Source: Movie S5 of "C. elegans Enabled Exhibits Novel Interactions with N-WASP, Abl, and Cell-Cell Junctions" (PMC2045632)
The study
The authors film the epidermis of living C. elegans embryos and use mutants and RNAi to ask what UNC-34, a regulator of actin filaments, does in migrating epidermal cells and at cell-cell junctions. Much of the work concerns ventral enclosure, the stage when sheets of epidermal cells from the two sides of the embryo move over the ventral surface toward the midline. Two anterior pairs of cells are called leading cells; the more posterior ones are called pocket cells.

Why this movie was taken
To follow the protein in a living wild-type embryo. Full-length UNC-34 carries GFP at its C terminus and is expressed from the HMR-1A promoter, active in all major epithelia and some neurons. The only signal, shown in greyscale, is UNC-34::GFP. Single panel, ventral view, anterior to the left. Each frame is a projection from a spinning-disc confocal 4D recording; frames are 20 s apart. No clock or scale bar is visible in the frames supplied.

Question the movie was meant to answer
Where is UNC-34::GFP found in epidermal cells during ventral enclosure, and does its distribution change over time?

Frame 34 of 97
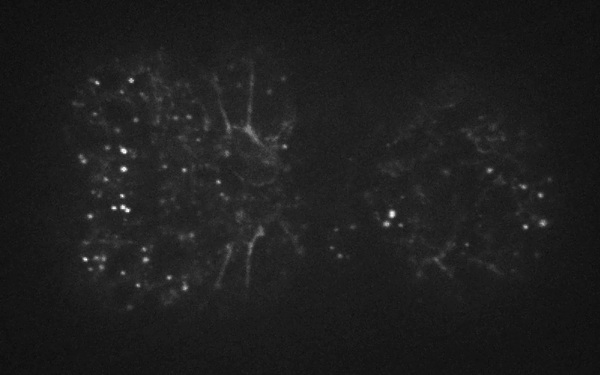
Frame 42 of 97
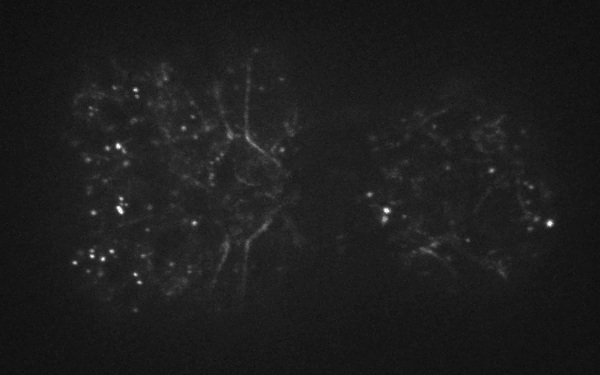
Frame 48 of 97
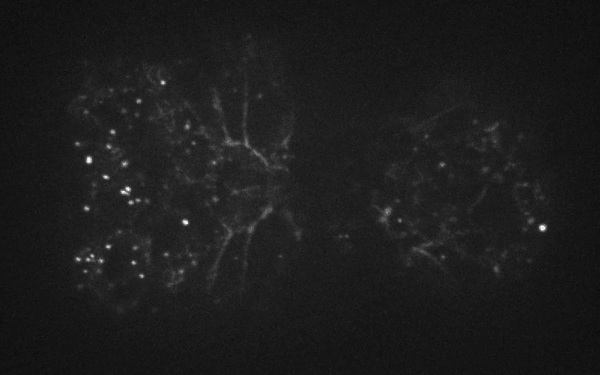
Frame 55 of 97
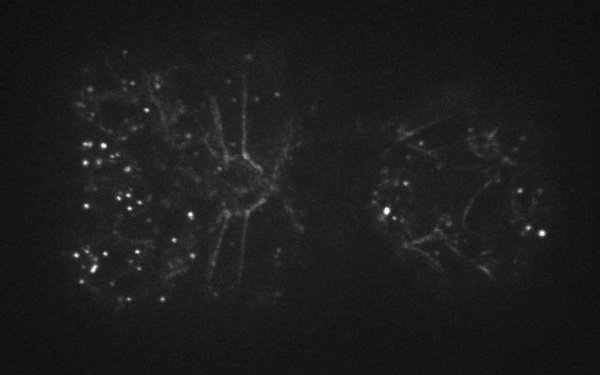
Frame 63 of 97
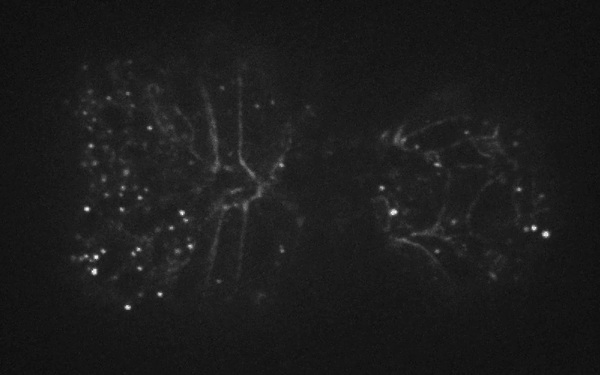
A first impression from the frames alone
Convergence has three phases, and the fast phase follows protrusions spanning the gap. Seen: the facing bends close slowly from about frames 34 to 44, several-fold faster by eye from about 44 to 55, then slowly again once the oblique segments meet at the vertex. The fast phase starts after a curved rim has reached the midline (frames 33-42). It coincides with fine transverse fibres in the remaining space (frames 47-48). Inference: thin protrusions may first touch or overlap, and the cell bodies are then pulled together, with the sheet as brake after contact. Established: leading cells make early contacts through actin-rich protrusions. The order is suggestive only. A change in cell-body contractility or in the underlying neuroblasts could also set the pace.

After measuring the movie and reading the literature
Closing skin cells pause, then surge at midline
In one of three normal worm embryos measured, two facing skin cells that were already closing stopped for about two minutes just before their front edges visibly met, then closed about twice as fast as before; what caused the pause or the surge was not tested, and the other two embryos did not show the pause.

In a C. elegans embryo, the skin closes over the belly when leading cells from the two sides meet at the midline. The first reader saw the facing corners of two such cells close slowly, then quickly, then slowly, and suggested that protrusions bridged the gap and pulled the cells together. The pulling could not be tested here, and the pattern did not recur in the two other normal embryos measured.

In this one embryo the change of pace is real. Corners tracked in every frame closed from 117 to 103 pixels over frames 34-44, from 103 to 60 over 44-54, and to 36 by frame 72. Template sizes and starting points agreed, and the anterior corners of the same cells changed pace too. Repeated frames and drift do not explain it.

The description starts too late. From frame 20 to 31 the cells were already closing at about 2.4 pixels per frame. They then stood still for some 140 seconds, resumed at about 2, surged at about 4.3, and slowed. The "slow phase" is largely a pause. The surge is lopsided: the lower cell moves at about 2.6 pixels per frame, the upper at about 1.6.

The curved front edges lie ahead of the corners during the pause. They visibly meet at about frames 39-43, and the main surge starts at about 42-44. That order fits a pull after contact. But the gap begins to shrink again at about 36-38, before visible meeting, and the cells had closed steadily with no visible rim contact. The fibres at 46-48 appear once the surge is under way. Protrusions too thin to see could have touched earlier.

In Movie S1 the facing tips close without a pause, although its 180-second sampling could blur one: the main movie resampled alike shows its pause plainly in two of three phases. In Movie S3 the edges also close without a pause, but the nuclei draw slightly closer at about first contact, a weak hint of a pull. The mutant movies cannot be aligned to contact or were not measured.

Figure 2B-E of the source paper shows this sequence, with edges apart at 14 minutes and meeting at 17, but no speeds are reported. Contact through protrusions and junction formation is established as filopodial priming, known here through a review; the original was not opened. Published timings found stop at first meeting.

My reading is ordinary enclosure with a stall and catch-up in one embryo. Contact-triggered pulling remains possible at about one in four. Three-dimensional tracking of several embryos with a membrane marker would settle the order of events.

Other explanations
(1) Contact-triggered pulling by overlapping protrusions. For: main surge (break at 42-44) begins 0-5 frames after rims visibly meet; S3 nuclei approach by about 9 px around first contact; protrusions too thin to see could have touched by 36. Against: resumption before visible meeting; directed closure without it; no force test; one embryo. About 0.27. (2) Contractility or neuroblast rearrangement pacing the cells. For: separation stalls as a whole; reviews show neuroblasts and myosin affect enclosure. Against: surge is unequal between sides; no marker here. About 0.13. (3) Roll, drift, focus or projection. For: one side surges more; regional shifts up to dy 4.4 px in the stall. Against: common shifts cancel in separation, dy within 1 px at 44-54, foreshortening about 10%; 2D projections cannot wholly exclude it. About 0.06. (4) Uneven frame timing. Fig. 2 stamps B=0, C=14, D=17, E=33 min; by-eye matches to frames 1, 38, 48 and about 95-96 give 12.3, 3.3 and about 16 min at 20 s, so 1-2 min is missing somewhere before frame 38; 38-96 fits 20 s. A gap within 31-38 would only lengthen the stall; a gap within 20-31 would lower the pre-stall rate. About 0.04.

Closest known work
PMC2045632 (opened): same movie; protrusions meet, then junctions form; no kinetics. PMC13072950 (opened, passages), nearest: review; leading cells extend, meet, form junctions and pull the epidermis ventrally; describes filopodial priming (citing Raich 1999, Curr Biol, not opened, which may hold kinetics). What is left as new is only the timed stall and lopsided surge, in one embryo. PMC7710025 (opened, passages): times enclosure from first protrusion to first midline meeting (24 min wild type; 48 min rga-8, 35 min wsp-1) in movies at 2 min intervals; no post-contact surge in the passages. PMC3410845 (opened, passages): F-actin and timing of actin events at 2 min intervals; the authors say rapid changes could not be measured. PMC7151205 (opened, passages): cells cease migration on contact and assemble junctions; neuroblasts affect enclosure. PMC4866721 (opened, search terms gave no match). Zippering hits PMC5339884 and PMC7614165 seen as abstracts only.

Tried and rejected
Rejected as the main cause: tracking jump (template sizes, smoothing, start frames agree for the bends), repeated or skipped frames, whole-embryo shift, simple foreshortening. Constant speed is rejected by the piecewise fits. 'Three phases' as a full description is rejected: a faster pre-stall phase precedes it. Not used: anterior-streak tracks before about frame 31 (inconsistent between templates). In Movie S3 the gap through the contact zone is unusable after contact because vacuole-like dark areas appear; edge gap posterior to contact and nuclei were used. Movie S1 positions are coarse and affected by noise spots. An all-phase resampling of the main movie against S1 was not run (3 of 9 phases tried).

